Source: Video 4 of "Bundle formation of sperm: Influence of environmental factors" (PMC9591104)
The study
The authors thaw cryopreserved bull semen and film the sperm in vitro, testing how medium viscosity, a swim-up step, time after thawing and a capacitating additive (bovine serum albumin, BSA) relate to sperm grouping into bundles.

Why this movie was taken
It is a representative example of a bundle of five cells, in a set with bundles of two, three and four. The medium contains 0.4% methyl cellulose, added to raise viscosity. The base medium is DMEM, with or without BSA; which was used here, and the time after thawing, are not stated. Single panel, phase contrast (20x objective), no fluorescent marker; single sperm are also in the field. The black bar at lower right is 20 µm. The caption gives 100 frames per second, played 5x slower (20 frames per second); the methods say 200 frames per second for 2 s. The file has 400 frames, so real duration is uncertain (about 2 or 4 s). No clock is printed.

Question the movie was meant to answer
How are the cells in the bundle arranged, how do their flagella beat relative to one another, and how, if at all, does the bundle move compared with single sperm nearby?

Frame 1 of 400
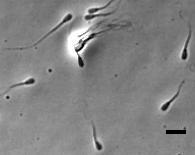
These are thawed bull sperm, each a flattened, paddle-shaped head carrying the DNA, a midpiece packed with mitochondria, and a long flagellum. Dynein motors slide the flagellum's microtubules against each other using ATP, and the resulting bends normally travel from base to tip and push the cell head-first. At this scale viscosity dominates and coasting is negligible, so progress depends on continued beating. Methyl cellulose thickens the medium further, which in other work makes flagellar waves tighter. Neighbouring flagella can also fall into step through the fluid or by direct contact. The movie asks whether joined cells do this, and whether it helps them travel.

The bundle appears as heads and midpieces packed closely together, with several flagella trailing the same way as a loose, partly separated sheaf. A thick pile or edge-on heads would explain the strong phase halo, which hides individual heads, so I cannot confirm five cells here. One head projects beyond the cluster; it may be a member or a cell lying against it. Two neighbours lie nearly parallel to each other beside the sheaf, apparently separate from it, while other single sperm point in various directions. Beating, synchrony and speed cannot be judged from one frame.

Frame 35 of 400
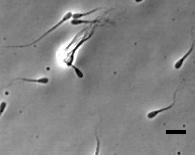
The bundle swims as one unit, its packed heads leading and its flagella pushing from behind. Relative to the drifting debris, it advances about 16 µm while its axis turns by roughly 20°, in the opposite sense to the gentle curve of most single sperm around it. Single motile sperm cover roughly 11 to 17 µm, so grouping gives no obvious speed advantage here. Additional flagella add thrust, but the bulky cluster adds drag, and forces that are not fully aligned would partly cancel and could help turn it.

The flagella change shape throughout: some run together as a thick cord, while others bend separately and splay toward their tips. This suggests partial coordination, but the frames are too widely spaced to establish phase or beat frequency. The projecting cell turns with the cluster, held along its midpiece about 12 to 14 µm behind the middle of its head, so it is attached rather than merely lying nearby; its flagellum probably runs into the sheaf.

The parallel pair also advances together, still separate from the cluster at their heads. The long, straight cell beside them keeps its shape and only drifts with the debris, so it is immotile.

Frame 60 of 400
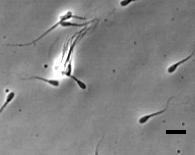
The bundle keeps swimming as one unit, advancing about 11 to 12 µm relative to debris while motile single cells cover roughly 8 to 12 µm. It is no faster than the best of them, so no advantage shows. The sheaf also swings further, continuing the slow turn.

Neighbouring flagella repeatedly merge into a thick cord and part again into distinct strands, so contact along the tails is transient and the beats are not locked together. The packed head end holds most of the cells together throughout. The projecting head rocks as if its own flagellum still beats, and its centre now lies about 18 µm from the packed front instead of 14. Its cell is therefore probably sliding outward along its own length, so the attachment can slip.

The parallel pair advances at single-cell pace into the immotile sperm, and the upper head now overlaps that cell's head and midpiece. The pair's tail tips cross the sheaf's, but overlap in projection does not show attachment. One single sperm has closed in on the cluster; whether it joins or passes is not yet clear.

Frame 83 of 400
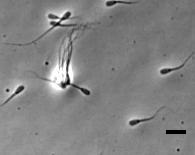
The bundle keeps travelling along the axis of its sheaf, about 10 to 11 µm relative to debris, while motile single cells cover roughly 7 to 13 µm. Its small earlier lead has disappeared, so several flagella still give no clear gain in speed. The projecting head tilts further from that axis, so its cell is probably pushing partly sideways, spending thrust on drag or turning.

The flagella come together as a cord, fray, cross and open into several near-parallel strands. Their bends therefore differ at least some of the time, although the cells stay held together at the head end.

The approaching single sperm runs into the cluster's front, where its head now overlaps the packed heads and its tail still trails sideways. This could be contact or passage at another depth; joining is not shown.

The parallel pair crosses the immotile sperm, and both heads emerge beyond it without dragging it along, so that overlap was passing rather than lasting attachment.

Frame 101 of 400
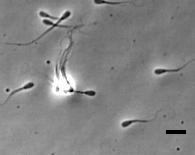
The bundle keeps swimming head-first, its packed end advancing about 8 to 9 µm relative to debris, while motile single cells cover roughly 5 to 10 µm. Pooling several flagella still gives no visible speed gain, and its turning is slight.

The projecting head flips by nearly 20° within about 8 frames near the start of the interval and then stays nearly perpendicular to the sheaf, its cell still held about 20 µm behind the middle of its head. In this position it should add drag, and any thrust from its cell would contribute little forward force.

The sideways-trailing tail beside the cluster shortens and fades as its head becomes lost in the halo. That sperm is still moving inward, either among the others or above or below them, so joining remains unproven.

Some flagella share a curve as a cord while others stand apart, consistent with partial, shifting coordination. A nearby particle creeps about 2 µm toward the sheaf, unlike other debris, probably because the beating tails draw fluid in from the side.

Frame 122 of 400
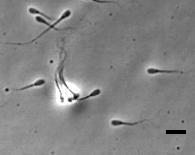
The bundle keeps driving its packed end forward by about 9 to 11 µm relative to debris, while motile single cells cover about 7 to 11 µm, so its pace still matches good single swimmers. The flagella spread into at least three strands, cross, then draw into a shared curve. This fits intermittent alignment through contact or fluid coupling, not fixed synchrony.

As the strands part, their bases lead to small, dark, separate bodies at the front. These are probably heads tilted out of the focal plane, though midpieces are possible, and five cells still cannot be counted.

The projecting head now swings past perpendicular, pointing slightly backward, so any thrust from its cell probably opposes travel or adds turning. The exposed stalk is at least midpiece length, with about 21 µm from the middle of the head to the cluster, so that cell is held near or beyond the end of its midpiece.

The nearby particle moves another 3 µm toward the sheaf, supporting inward flow. The sideways tail is no longer distinct, leaving joining unresolved, while another single sperm approaches from the side.

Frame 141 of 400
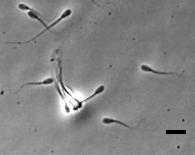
The bundle keeps towing itself forward on its bundled flagella, its front advancing about 11 to 12 µm relative to debris against roughly 6 to 10 µm for motile single cells. That small lead resembles earlier fluctuations and is not firm evidence of an advantage. The flagella open into several strands, cross and gather again into a shared curve, so coupling stays intermittent.

The projecting head tilts only slightly farther backward relative to the bundle, but its distance from the packed front grows from about 21 to 25 µm. It creeps forward along its own axis at about half the pace of free cells, so its own beat is probably pulling its tail out against resistance from the cluster. The outermost body at the bundle's front now looks elongated, supporting a tilted head there.

The approaching sperm reaches the sheaf's side, but has not visibly attached or turned. A particle behind it moves away about 6 µm relative to other debris, probably pushed by its beating tail. In the parallel pair, the upper head gains about 2 µm, so those heads are not rigidly joined.

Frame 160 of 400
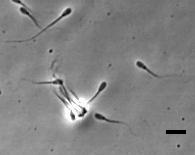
The bundle keeps swimming on its shared flagella, its front advancing about 9 to 10 µm relative to debris, within the roughly 6 to 11 µm of motile singles. The flagella separate into at least three strands near their bases, with the outermost one leading to the elongated front body. That fits several heads side by side, but not yet a firm count of five.

From about frame 148 another strand stands apart along the flank nearest the projecting cell, its base lost in the halo. It could belong to a member or to the sperm that ran into the front earlier.

The particle behind the tails moves about 7 to 8 µm backward. Drawn inward earlier, it now appears carried off in the wake, as expected of a tail-driven "pusher", which draws fluid in from its sides and expels it along its axis.

The projecting head tilts about 10° farther backward and moves only about 4 µm, along its own heading. That is about half the pace of free cells, so its tail is probably still held.

The approaching sperm's head crosses the sheaf without turning into line or clearly stopping, so overlap at another depth is as likely as contact. Another single sperm nears the bundle's front.

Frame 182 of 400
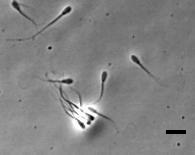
The projecting cell breaks into free swimming pace: near frames 165 to 170 its head goes from about 0.2 to 0.4 to 0.5 µm per frame along its own heading. It covers about 9 µm, mostly backward relative to the bundle, while turning some 20° farther from the bundle's axis. Its exposed tail bends back and forth, so it is actively beating and probably pulling free, although the tail still ends in the halo.

The bundle keeps swimming, its outermost front head advancing about 13 µm relative to debris and the bodies nearer that cell about 11 µm, against roughly 6 to 10 µm for motile singles. The front still turns toward that flank, but more slowly than before although the cell now points farther back, so a backward pull from that cell is not clearly what turns the group.

The outermost front body is now clearly a head leading into its own flagellum, with two smaller bodies beside it, probably tilted heads. With the projecting head that makes four likely members. Their flagella fan out and cross, again without lasting synchrony, while the flank strand swings away from the sheaf and is carried less far forward than the front.

The sperm crossing the sheaf emerges without turning, so it was passing. The newcomer overlaps the cluster's flank unslowed, its head narrowing as if rolling edge-on; attachment is not shown.

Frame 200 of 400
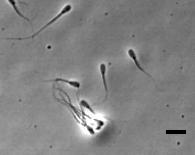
The projecting cell now swims away head-first, so it is slipping free or already loose. Its head moves about 7 µm relative to debris, at single-cell pace, while its beating tail draws out of the halo. The faint tip still lies beside the cluster, so complete release is not certain. It should not be counted as a stable member.

The remaining bundle advances about 11 to 12 µm against 5 to 8 µm for motile singles, its clearest lead yet. Its front bodies now advance equally and the line of heads almost stops rotating. Less opposing thrust from the departing cell could explain the gain in pace, but rotation was already slowing while that cell was attached. The flagella fan out, then converge along their middles while the distal parts loop apart, so coordination remains partial.

The flank strand pivots until it lies across the sheaf, which no cord of coordinated flagella would do, so it probably belongs to a cell moving on its own course.

The two small front bodies repeatedly join into one hook; they may be one bent, rocking cell, which weakens the earlier four-cell count.

The newcomer slides backward along the flank without slowing and its head broadens again, consistent with rolling while passing.

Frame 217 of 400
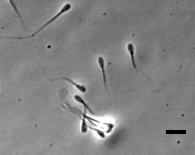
The remaining bundle keeps driving forward, its two front bodies advancing about 11 µm relative to debris against roughly 5 to 8 µm for motile singles. The lead has now lasted two intervals, consistent with less opposing thrust after the projecting cell left, though that cause is unproven. The released cell's visible tail tip now stands well clear of the halo, supporting full detachment. The newcomer also swims off backward, drawing more tail from the halo, which fits passing.

Another sperm's head sharpens beneath the sheaf near frame 205, at the end of the strand that had stood along the flank, so that strand was its tail. This is almost certainly the sperm that ran into the front and vanished in the halo about 110 frames ago: one arc of constant speed (0.43 µm per frame) and constant clockwise curvature joins its path before entry to its path now within about 1 µm. It crossed the cluster without slowing, so it neither joined nor was held, whether it slipped between the cells or swam at another depth.

The bundle's flagella stay separate near their heads, meet farther back, then blur distally, probably bending out of focus. Five stable members still cannot be counted.

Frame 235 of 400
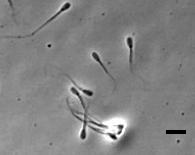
The remaining bundle keeps swimming and turns gently again, by about 10°, in the same sense as before. Its front bodies advance about 10 to 13 µm relative to debris against roughly 5 to 9 µm for motile singles, so the lead now spans a third interval. Pooled thrust with little opposing force is a plausible cause, but a few cells cannot exclude simple differences in vigour.

At least three strands run from the packed end. They cross and fray distally, with short-lived tight bends, and by the end two or more follow one smooth, nearly parallel curve. That is momentary alignment, still not a locked rhythm. The two small front bodies look briefly separate, then form an angle again, so one bent cell and two neighbouring heads both remain possible.

The sperm beneath the sheaf moves about 7 µm along its own heading, at single-cell pace, drawing its tail across the bundle, as expected of a cell passing through. Farther back, two oppositely directed singles overlap without slowing, showing that contact in projection need not cause joining.

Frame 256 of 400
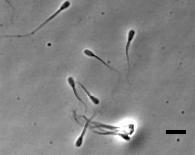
The bundle keeps swimming head-first, its front bodies advancing about 11 to 13 µm relative to debris. Motile singles cover roughly 6 to 11 µm, so the fastest now nearly matches it. The pace is sustained, but some single cells can reach it without pooling thrust.

Along the sheaf, three and at moments perhaps four strands emerge from the packed end. Their near-head parts stay close to straight and parallel, while their far ends fray into fine, sharply bent tips that differ from strand to strand. The joined ends probably restrict bending near the heads, leaving each flagellum to bend more independently where it is free; methyl cellulose may tighten those bends. By the end, one strand stands apart from the others. The two small front bodies show a clear gap more than once while travelling together, which favours two neighbouring heads, though not conclusively.

The sperm beneath the sheaf moves about 9 µm away along its own heading, its tail still trailing across the bundle, so it is a passer-by. The two oppositely directed singles also separate.

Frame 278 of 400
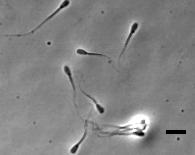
The bundle now beats partly as one, and its heads advance about 12 to 14 µm relative to debris while motile singles cover roughly 7 to 11 µm, so its lead returns. The near-head parts of several flagella swing more widely than in the previous interval, repeatedly sweeping together, slanting as parallel strands, then flattening about 3 to 4 frames later, while the outermost head rocks alongside. One cycle of the outermost flagellum takes about 7 frames, roughly 14 or 29 beats per second depending on the true frame rate. Nearby singles beat about every 8 frames, so joining does not change the rhythm greatly. The tips still curl and fray separately, so the synchrony is partial, probably strongest where cells are held close.

The two small front bodies stay apart through most of this stretch, and by the end each appears to lead into its own strand. That supports two tilted heads beside the outermost one, making at least three likely members. The crossing sperm continues away.

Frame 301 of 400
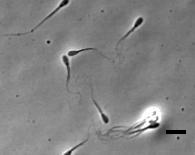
The bundle pulls further ahead while turning. Its front bodies advance about 14 to 15 µm relative to debris on the inner flank, and the outermost head about 16 µm, while motile singles cover roughly 6 to 12 µm. The group therefore veers toward the two small heads, probably because thrust is uneven across cells joined at the front.

Its flagella go through a clear episode of shared beating. They pinch into one dark strand behind the heads, reopen, slant together as close parallel strands, then carry a common bend farther back before the ends loop apart. Because they separate and realign within a few frames, fluid coupling and brief contact are likelier than lasting adhesion along the tails. At the most slanted moment about four strands are visible near the heads, which suggests at least four members, although halo fringes could mimic one and five remains unproven.

Away from the bundle, two singles swim almost head to head: the cell that left the bundle and the newcomer that slid past its flank. The released cell has kept curving in the bundle's sense while the newcomer curves the other way, which brings them together. Their halos meet but a gap remains, so joining is not shown.

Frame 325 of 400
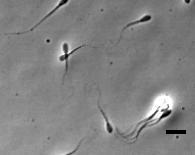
The bundle now comes closest to beating as one. Its front advances about 15 to 17 µm relative to debris, against roughly 8 to 12 µm for motile singles, and it keeps turning toward the two small heads. After another pinch and a brief fan-out, three or four flagella run side by side and share a deep bend well behind the heads, ending in a single S-shaped wave. These aligned moments do not recur at one clear interval: near the heads, similar shapes come back only loosely, after about 10 to 13 frames, whereas singles repeat every 8. The alignment is therefore strong but brief, not a locked rhythm, and the tips still fray. It accompanies the larger lead, which fits less wasted thrust, though steadier pushing since the backward-pointing cell left could also explain it.

A particle just ahead creeps about 2 to 3 µm forward, probably pushed by fluid the bundle displaces.

The released cell and the former newcomer overlap, then cross without slowing, so they slid past or swam at different depths. Even a former member does not join a cell it meets here. Another single reaches the sheaf's tips without visibly joining.

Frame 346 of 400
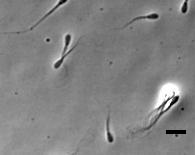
The bundle keeps its lead although its shared beat loosens. The outermost head advances about 15 to 16 µm relative to debris and the small heads about 14 µm, against roughly 8 to 11 µm for motile singles, so the turn toward the small heads continues. The deep S-shaped bend runs out to the tips. The flagella then splay at their bases, gather into a cord farther back, and fan out again into crossing strands with looped ends. By the end one thick cord runs straight from beside the outermost head while other strands curve away. Progress stays steady meanwhile, which weakens my suggestion that close alignment drives the lead; several cells pushing roughly the same way may suffice.

At least three strands, at moments perhaps four, lead to the packed end; five members remain unconfirmed.

The single that reached the sheaf's tips swims on, and a gap opens, so it did not join. The crossing pair also pulls apart head-first.

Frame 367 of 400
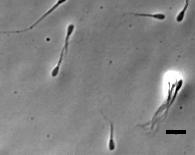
The bundle keeps swimming ahead and turning while its shared beat partly returns. The outermost head advances about 14 µm relative to debris and the innermost small head about 12 µm, against roughly 7 to 10 µm for motile singles. The turn therefore continues toward the small heads, as expected if thrust is uneven across cells joined at the front.

The cord behind the outermost head splits, and several flagella take up a common kink behind the packed end, then stand more upright near the heads. Similar shapes return about 9 frames later on both flanks of the sheaf, so the near-head parts now share a rhythm more regularly than before, close to the single-cell beat. The distal parts still cross, reopen and fray. Two small bodies repeatedly top separate strands beside the outermost head, strengthening the case for at least three members. A fine spur between them and that head could be a fourth, or part of a neighbour; five remains unconfirmed.

A particle beside the outermost head drifts about 1 µm toward the bundle, weakly consistent with side inflow. The crossing pair's heads move farther apart as their tails slide past each other.

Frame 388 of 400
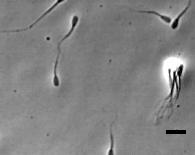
The bundle keeps its lead and its slow turn, swinging its axis further toward the small heads. Its outermost head advances about 14 µm relative to debris and the small heads about 12 to 13 µm, against roughly 7 to 10 µm for motile singles.

The flagella draw together behind the heads and reopen at intervals of about 8 frames, the beat period of nearby singles. Their alignment then loosens: by the end the near-head parts cross and the distal parts spread into thin, separate strands, yet progress continues. This again suggests that roughly aligned thrust matters more than exact synchrony. Four strands are now visible near the packed end, strengthening the case for at least four members, though crossings complicate the count and five remains unproven.

A particle beside the sheaf moves about 2 µm toward it, while one ahead edges forward, consistent with side inflow and fluid pushed in front.

The parting singles' tails overlap almost end to end, but their heads still separate freely. Two other singles converge until their heads nearly meet, without demonstrated attachment.

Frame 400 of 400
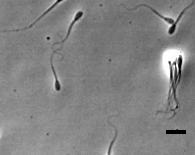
The bundle ends the movie still swimming head-first as one unit, its outermost head advancing about 8 µm relative to debris and the small heads 7 to 8 µm, against roughly 4 to 7 µm for motile singles. Over this shorter interval that is nearly its previous pace, and its lead is smaller than at its best. Three front bodies keep their side-by-side order while their flagella draw together, reopen and cross, ending with separately curled tips. Cells joined at the front with tails free to move would give this persistent grouping without locked beating. At least three members are well supported and four are likely, but five cannot be confirmed.

The particle beside the sheaf moves about 2 µm inward and backward and reaches the outer flagella, so direct pushing may now add to fluid flow.

The two converging singles overlap as one head slides past the other without stopping, so no attachment is shown. That cell now heads toward the bundle but has not reached it. The parting pair's heads separate another 9 µm.

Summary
Sperm held together at the head end swim as a unit because their free flagella, beating by dynein sliding, push roughly the same way. Times are frame/100 s, or half that at 200 frames per second. Until about 1.7 s the bundle swam head-first at about the pace of good singles, while its tails merged into a cord and frayed. One projecting cell slid steadily outward (12 µm from head centre to cluster at the start, 20 µm at 1.0 s, 30 µm at 1.6 s) while swinging past perpendicular. Near 1.7 s its head jumped to free swimming pace, and its tail drew clear by about 2.2 s. From about then the bundle sped up from roughly 0.5 to 0.65 µm per frame, while motile singles stayed near 0.4. Its flagella shared bends in episodes, most deeply near 3.25 s and most regularly after about 3.5 s, when near-head shapes returned every 8 to 9 frames; singles beat steadily every 8. Passing sperm did not join. The one that met the front (0.7–1.1 s) crossed the cluster at unchanged speed and curvature and emerged beneath the sheaf near 2.05 s.

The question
The movie answers this partly. Heads or midpieces are packed side by side with tails trailing together (frames 122, 301, 400). At least three members remain at the end and four are likely; the departed cell could make five, but the halo prevents a firm count. The flagella align partially and intermittently: they cross and splay in frame 122, run parallel near the heads in 301 and curl separately at the tips in 400. The bundle moves progressively while turning. It clearly outpaces most nearby singles after frame 200, though at 256 the fastest single nearly matches it. In other work on human sperm, groups joined at the head region with unbound tails also outpaced singles (PMC10164193), whereas unattached clusters of bull sperm in viscoelastic fluid were slower than singles (PMC5466690). The uncertain frame rate prevents absolute speeds and beat frequencies.

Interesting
1. A misaligned member works its way out, and the bundle then gains speed. Before and after release its head turns at about the same rate, roughly 0.9° per frame, faster than the bundle. A member whose own curve does not match the group's may therefore swing out and slip free. The departure and timing are clear; cause is not, from one event. Tracking many bundles before and after losses would test it.

2. The bundle turns counterclockwise through roughly 220° (frames 1, 122, 217, 301, 400), and the released cell keeps that sense. The other singles that could be followed long enough curve clockwise, so a handedness shared by the whole field does not explain the turn. In other work, bull sperm that stop rolling in thick media circle because their beat is asymmetric, and a rare roll flips the sense (PMC8387022). A four-cell bundle filmed in the same study circles clockwise. The members may share one roll orientation, or the bundle may follow the opposite wall. Resolving depth and head orientation would separate these.

3. Particles drift in beside the tails and one is carried backward, suggesting pusher-type flow that could align neighbouring cells. Confidence is low to moderate, because few particles were followed and contact is possible near the end. Tracer-bead velocimetry around bundles and singles, at several viscosities, would test it.

